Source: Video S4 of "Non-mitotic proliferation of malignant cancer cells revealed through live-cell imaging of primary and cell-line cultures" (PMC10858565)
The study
The authors put cells from surgically removed human brain tumours into primary culture and follow them by live-cell imaging, to compare how cells from different tumours behave and increase in number. They also film HeLa and A549 cells under anti-cancer drugs, but those are not in this movie.

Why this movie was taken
It collects examples of one class of cell behaviour from three patients, shown one after another. A (0–12 s of playback): Case 1, second-recurrence Grade III hemangiopericytoma, from a patient given chemotherapy before surgery; scale bar 20 µm. B (12–31 s): Case 4, typical meningioma; scale bar 50 µm. C (31–42 s): Case 70, brain metastasis of breast cancer; scale bar 20 µm. Images are greyscale transmitted light (the methods say phase contrast, 10X), with no fluorescent marker described for these clips. The general methods give one image every 5 min; the interval for each clip is not stated, and the two frames seen carry no clock. Printed headings are the authors' own labels.

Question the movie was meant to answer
Do single cells change in shape, rounding, attachment or number over time, and how?

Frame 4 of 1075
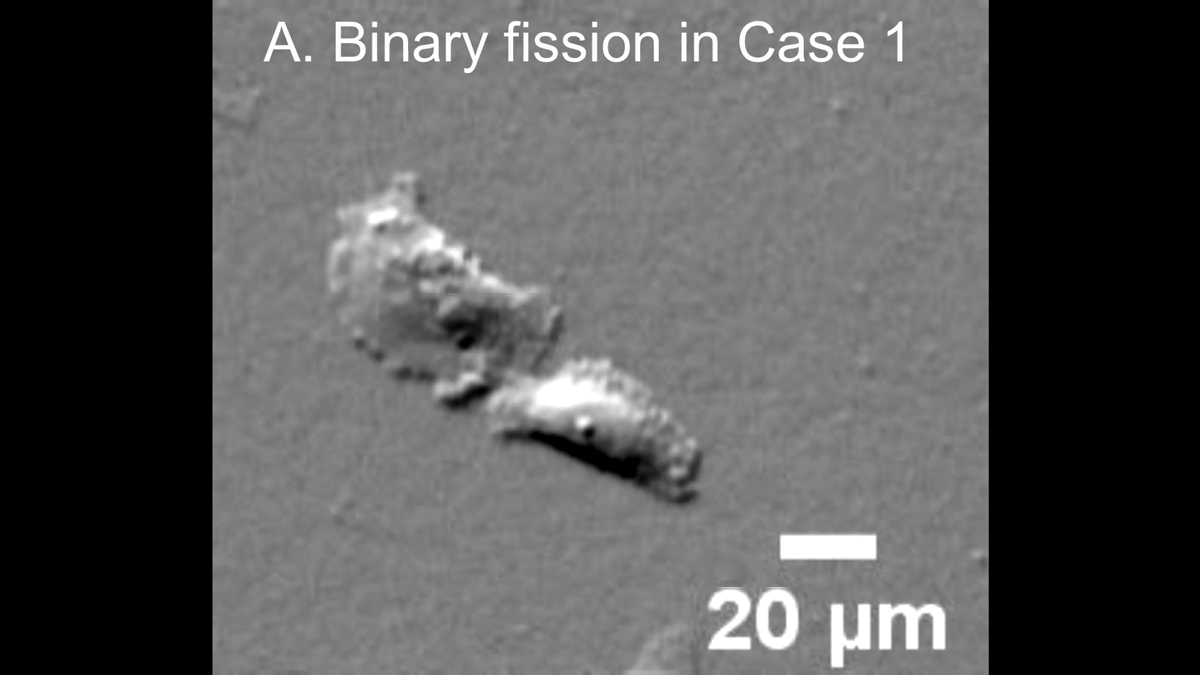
These are cells from a recurrent hemangiopericytoma, a mesenchymal tumour, growing in culture after the patient had received chemotherapy. On a dish, such cells normally grip the surface through integrin adhesions linked to actin, and spread and crawl by pushing out thin lamellae while myosin pulls in the rear. In most cultured animal cells, division starts with loosening of these adhesions and rounding up, which makes room for the spindle; an actomyosin ring then pinches the cell in two and the daughters respread. The clip asks whether these tumour cells follow that course or change shape and number another way. "Binary fission" is the authors' reading, which one frame cannot test.

At the start, neither body is rounded as a typical mitotic cell would be. One is broadly spread, about 50 µm long, with a thin, ruffled margin and a granular centre, probably organelles and vesicles around the nucleus. The other is elongated and narrower, and its strong relief shading suggests it is thicker and less flattened. They meet at a narrow junction, so they could be separate neighbours touching, sisters from an earlier division, or two lobes of one cell still joined by cytoplasm. No nucleus or chromosomes can be resolved to decide. The surrounding dish is nearly empty, so crowding is not constraining them.

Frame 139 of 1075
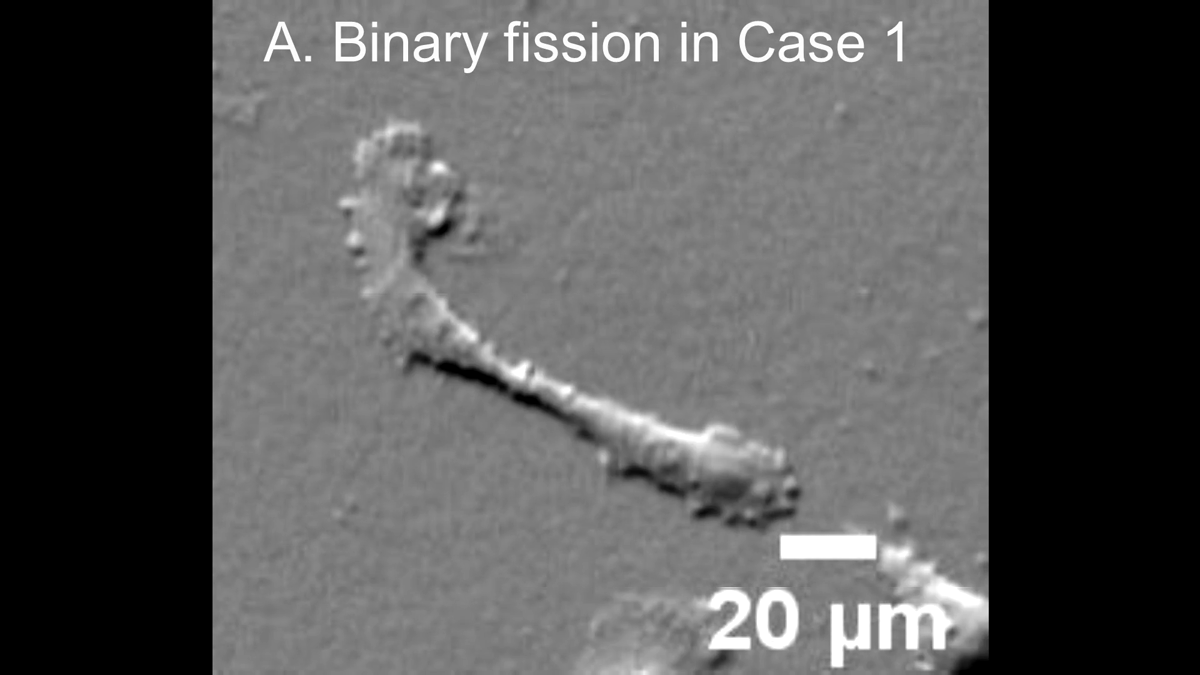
The larger tumour cell is being drawn out between two opposed, adherent ends, while its thicker partner has moved away. The pair stayed in contact through most of the interval as both shifted in the partner's direction, then parted late, leaving roughly a 20 µm gap. The partner shortened and re-elongated repeatedly, which fits crawling better than mitotic rounding. Whether it merely let go of a neighbour or broke a cytoplasmic link remains unresolved.

The larger cell first narrowed its broad rear sheet into two arms. It pulled the longer arm almost fully in, then extended it again and widened its tip into a ruffled lamella. With its other end advancing behind the partner, it now spans about 110 µm, with a long, narrow waist between the two ends. Actin-driven protrusion and adhesion at both ends are probably pulling against each other, emptying cytoplasm from the middle.

The cell never rounded up, and the waist narrowed along a long stretch rather than at a local furrow. That favours traction over ordinary cytokinesis, but the waist is still intact, and a failed or delayed rear retraction could look the same.

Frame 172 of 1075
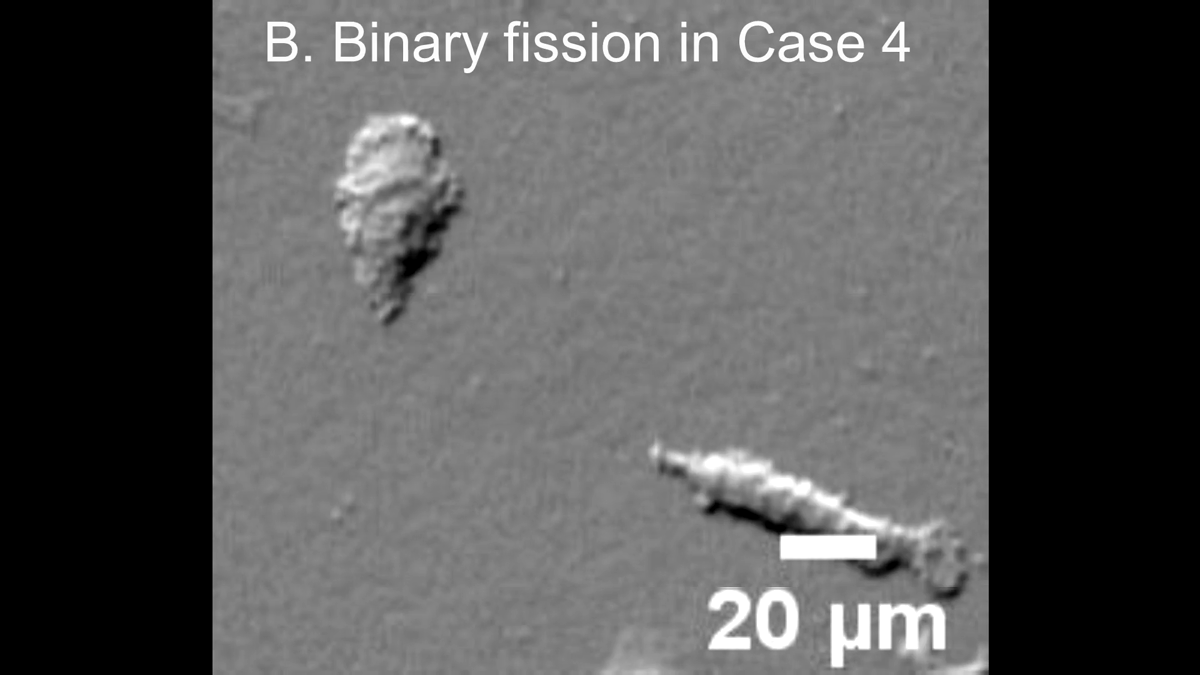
The tumour cell has now split in two by stretching, with no mitotic rounding. Its waist thinned steadily to a thread only a few micrometres wide while both ends stayed spread, then gave way abruptly near the rear body. Both broken ends drew back, leaving roughly 60 µm between them, which suggests the thread was under tension. The front body probably supplied much of the pull, since it kept advancing behind a ruffled lamella. The heading has changed to Case 4, but these are still the Case 1 cells.

Released from that pull, the rear body shortened into a thicker teardrop, probably through actomyosin contraction, while the front body stayed elongated and shortened its tail. This resembles traction-driven cytofission described in other cells. Delayed abscission of sisters joined since an earlier mitosis remains possible. Without visible nuclei, the rear body could also be an anucleate piece torn off during failed retraction; such fragments can survive and even crawl for hours, so continued movement would not prove it is a viable daughter.

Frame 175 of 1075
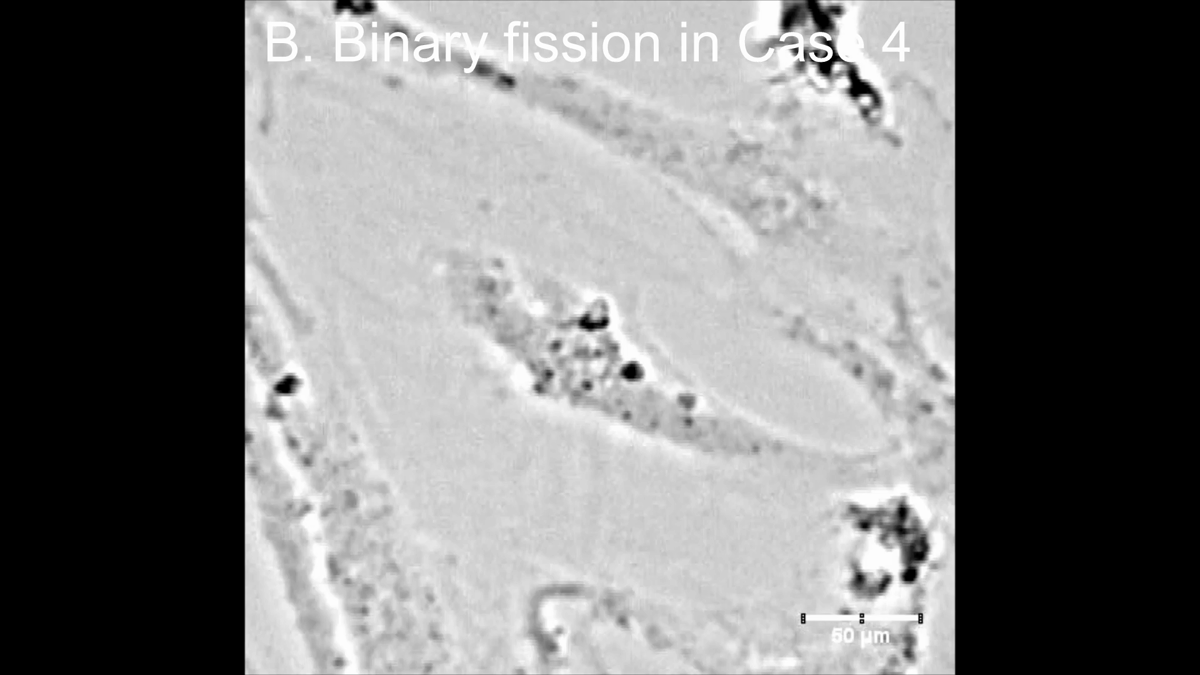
The movie has moved to a different tumour, so nothing here continues from the split hemangiopericytoma cell, whose two pieces leave view with their nuclear content and survival untested. These are meningioma cells, from a tumour of the arachnoid (meningothelial) lineage, and they start flat and firmly attached. The central cell is a long spindle, with a body about 160 µm long and a thin tail reaching toward its neighbours, possibly touching them.

Its low phase contrast and faint edges indicate a thin, well-spread cell in interphase, not a rounded mitotic one. Dark granules crowd its middle, probably lysosomes, lipid droplets or ingested debris around a nucleus, though no nuclear outline is clear enough to count. No furrow or narrow waist is present yet.

Other elongated cells lie around it, leaving open dish on both flanks. The dense, refractile clumps nearby are probably dead or detaching cells, but one frame cannot establish that.

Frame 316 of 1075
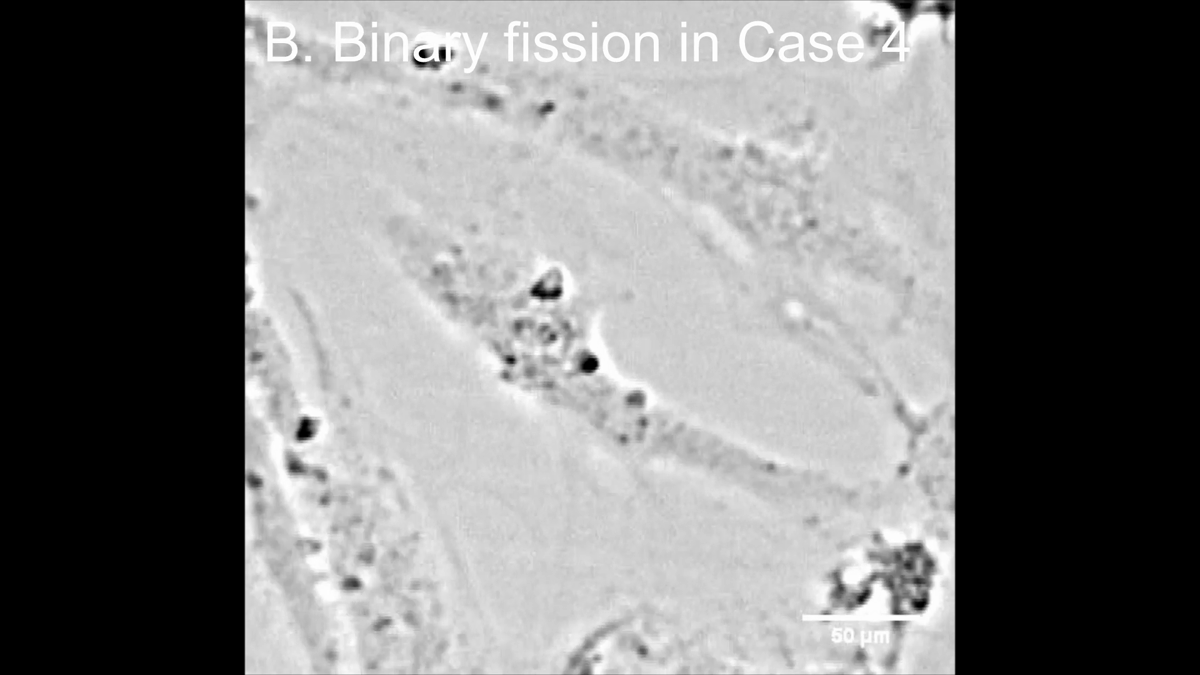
The meningioma cell is stretching along its axis without rounding, and it is refilling its tail rather than thinning it. The leading end creeps forward as a thin, pointed lamella, probably driven by actin, and the granule-rich centre follows by about 20 µm. Meanwhile the far end stays spread on the dish. A small granule in the tail lags behind and then drifts slightly the other way, so its distance from the nearest large granule grows from roughly 35 to 65 µm, showing that the two parts of the cell are separating.

The once hair-thin tail first loses its curved link toward the neighbour, then widens into a smooth, granule-poor arm that extends past its old path. Renewed protrusion at that end is the likely cause, with cytoplasm flowing in.

Opposed traction is therefore plausible, but there is still no furrow or break. The granules remain one cluster, with no sign of a second nucleus. The neighbour beside the tail also remodels, drawing into thin strands.

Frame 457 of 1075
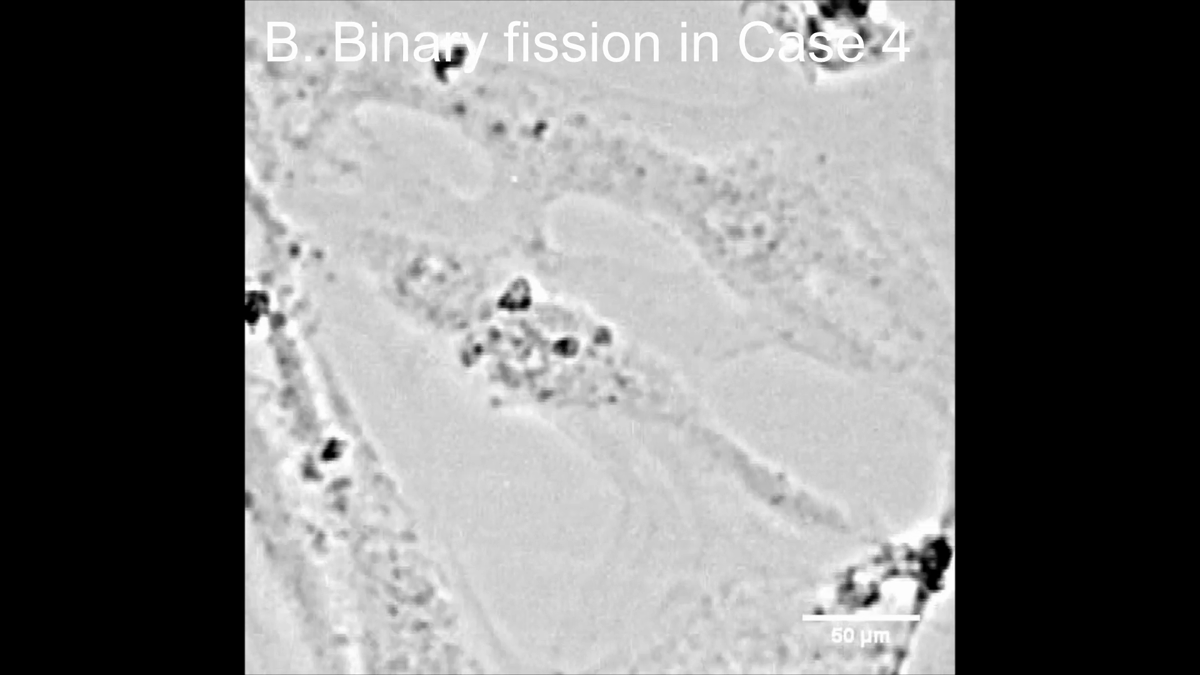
The meningioma cell is still being held out at both ends and has not divided. Midway through the interval a large dark particle on the cell edge at the base of the tail slid fairly quickly toward the main cluster, so its distance from the largest particle fell from about 60 to 40 µm. The fine granule within the tail did not follow: it stayed almost still, and its distance from that same large particle grew from about 65 to 100 µm. The two markers therefore do not report one common flow of cytoplasm. Contractile flow of the cortex could carry a particle stuck to the cell surface, while transport along microtubules could move one that is inside.

The tail has bent, swung sideways and slimmed beside the body, while its outer part, around the still granule, stays thicker. This probably reflects tension and changing adhesion, with no local furrow and no rounding.

In the front lobe, granules now ring a paler patch, set off from the main cluster. It could be a nucleus or merely an organelle-poor zone. The neighbour along this flank has spread thin sheets toward the cell, enclosing windows of bare dish, so contact may also be reshaping it.

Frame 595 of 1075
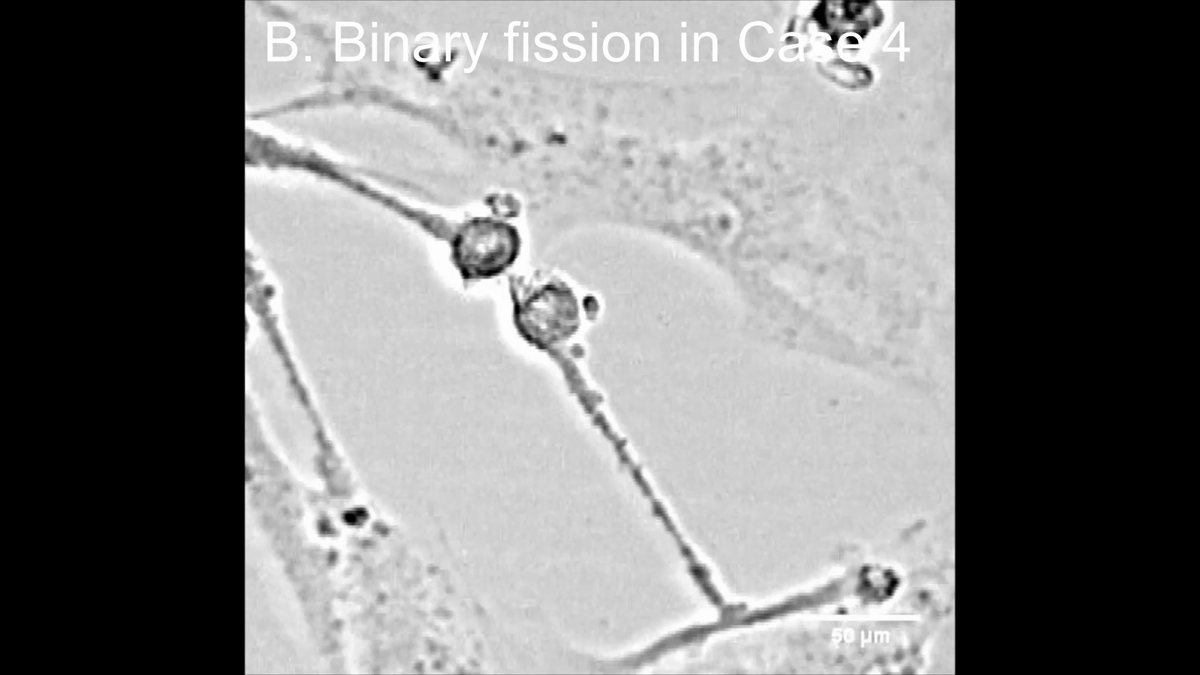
The meningioma cell has now balled up and split into two similar rounded daughters, and it passed through a recognisable anaphase on the way, so this is mitosis with cytokinesis rather than traction-driven tearing. This corrects my earlier leaning toward opposed traction. The cell first narrowed into a thick spindle, then gathered into a single body about 40 µm across, probably through loss of adhesion, cortical actomyosin tension and osmotic swelling. Just before division, two dark bars stood across its long axis about 20 µm apart, with a pale zone between them, as expected of separating chromosome sets, though no DNA label confirms it. The next recorded image shows two bodies of about 27 to 29 µm. If the stated five-minute interval applies here, the step from rounded cell to two daughters took roughly 20 minutes. A fine bridge could still join the daughters.

Rounding was incomplete: two long arms stayed anchored, and each daughter inherited one. The division axis follows them, perhaps because retained adhesions helped orient the spindle, as retraction fibres do in other cultured cells (PMC7614879). The lower arm, about 135 µm long, is thin and beaded, as if drained of cytoplasm.

The large dark granules now sit outside the daughters, so they were probably surface debris and poor tracers of cytoplasmic flow. The pale patch disappeared as the front lobe narrowed, leaving its identity unsettled.

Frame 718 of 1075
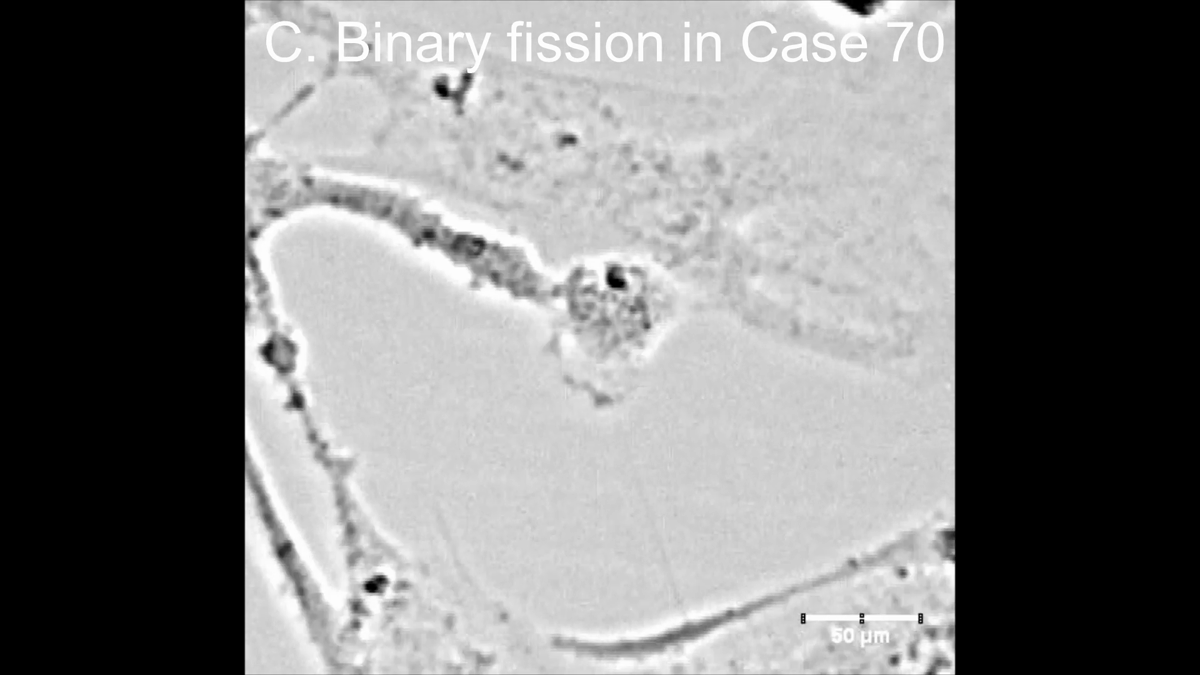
The two meningioma daughters are respreading after division, the expected exit from mitosis. A fine bridge, roughly 10 to 15 µm long, is now clear between them, supporting the earlier suspicion that they were still joined. It is probably the remnant left by cytokinesis. The daughters draw together and hide it for a while, but a narrow link shows between them again at the end, so abscission has probably not finished, unless this is a renewed contact.

The daughters recover differently. The first flattens early, refilling its inherited arm to become a thick, elongated cell. An oval outline within it could be a re-forming nucleus. Its sister stays compact longer, pushing out a small lamella at one flank while its long arm thins. The arm then lets go rather abruptly, leaving a small nub at its anchor and a faint thread, probably a retraction fibre, and the neighbour's kinked edge straightens, suggesting the arm had been under tension. Freed of it, the sister spreads to about 45 µm wide with a ruffled front, probably by actin protrusion and new adhesions.

A dark particle that lay beside the sister moves onto its body and stays there, so the cell has caught surface debris and may have engulfed it.

The heading now names Case 70, but these are still the Case 4 cells.

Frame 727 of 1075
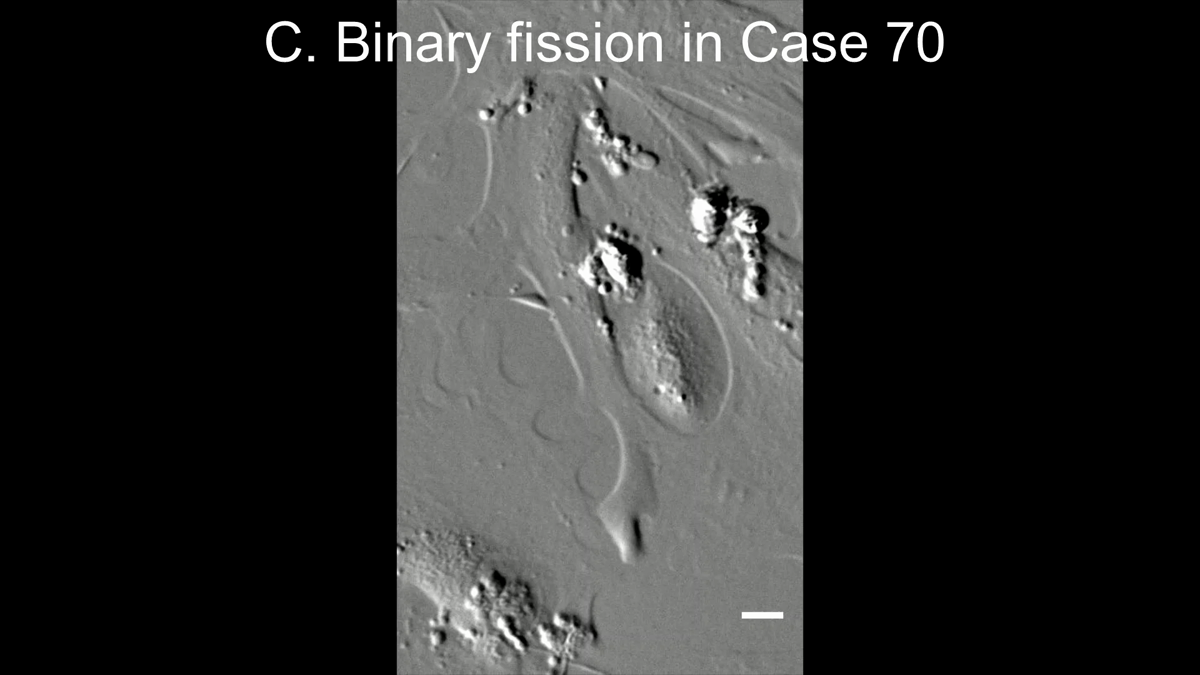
The movie has moved to a third tumour, a breast cancer metastasis to brain. The meningioma daughters did not visibly change before leaving view, so whether they completed abscission stays untested.

The central oval cell, about 80 by 50 µm, is flattened and firmly attached, as expected in interphase. Its thicker, granular middle probably holds the nucleus and surrounding organelles, and a thin, smooth lamella surrounds it, probably supported by actin and adhesions. The cell shows no rounding, furrow or waist, and no nuclear outline is clear enough to count. It has no obvious long arm and is not yet strongly polarised for crawling.

Large, very flat cells seem to lie around it, so neighbours may influence its movement more than in the sparse first culture. Some could be stromal cells, since no marker identifies carcinoma cells here. The knobbly, strongly refractile cluster at one end of the oval cell is probably dying cells or debris, and could be mistaken for part of it.

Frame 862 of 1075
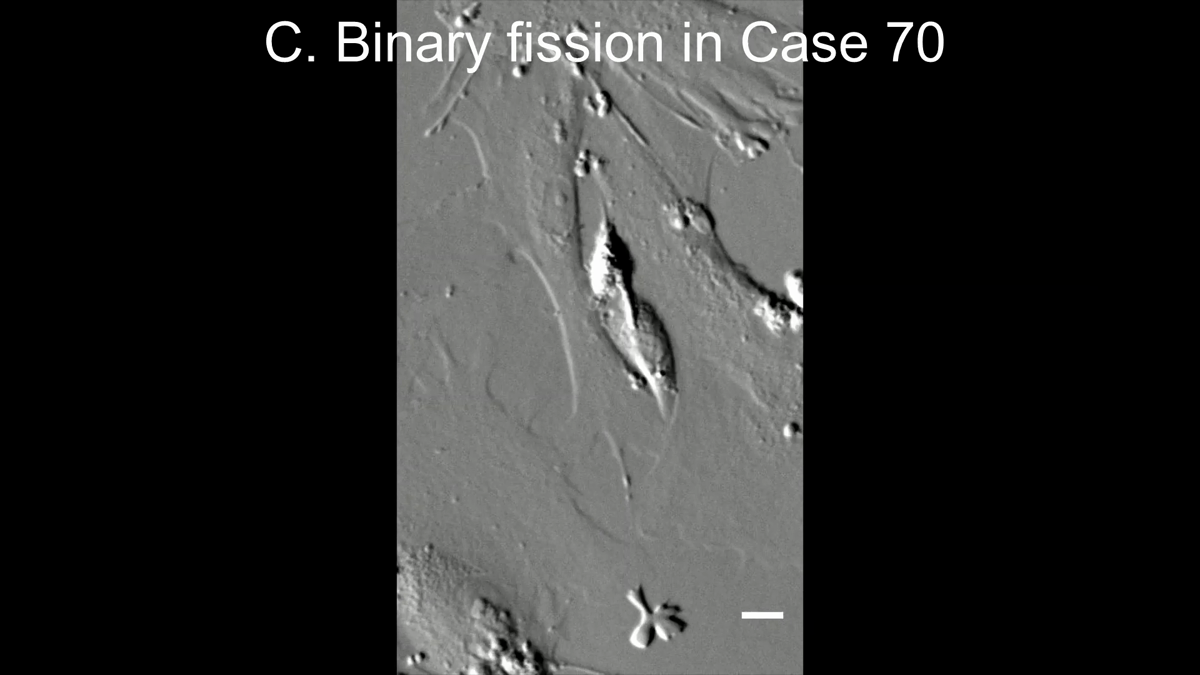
The bright cluster at the end of the oval cell contains a living cell, which corrects my earlier reading of it as dying cells or debris. That cell first pushes out short spikes, then sends a thick process along the oval cell, draws it partly back and extends it again. This suggests actin-driven probing or crawling over or beside its neighbour, though the two could still be connected lobes. By the end a ridge runs from the cluster to a tapered tip near the oval cell's far end, giving a spindle-like outline about 100 µm long. The far part of that ridge could be the process or the thickening edge of the oval cell itself.

Meanwhile the oval cell loses its smooth lamella and shrinks in outline to about 50 by 35 µm. Adhesion loss and actomyosin contraction probably draw it in; the lattice of ridges on its surface may be wrinkling or actin cables. A round outline about 10 µm across, with a dark granule beside it, shows in its middle and could be a nucleus or a vacuole. The cell has not become a sphere, and neither body shows a furrow or clear division.

Farther along, a small fan-shaped body advances, draws its tail into a thread, then contracts into refractile lobes as the thread fades. It could be a torn-off cytoplasmic fragment or a small cell; no nucleus is visible.

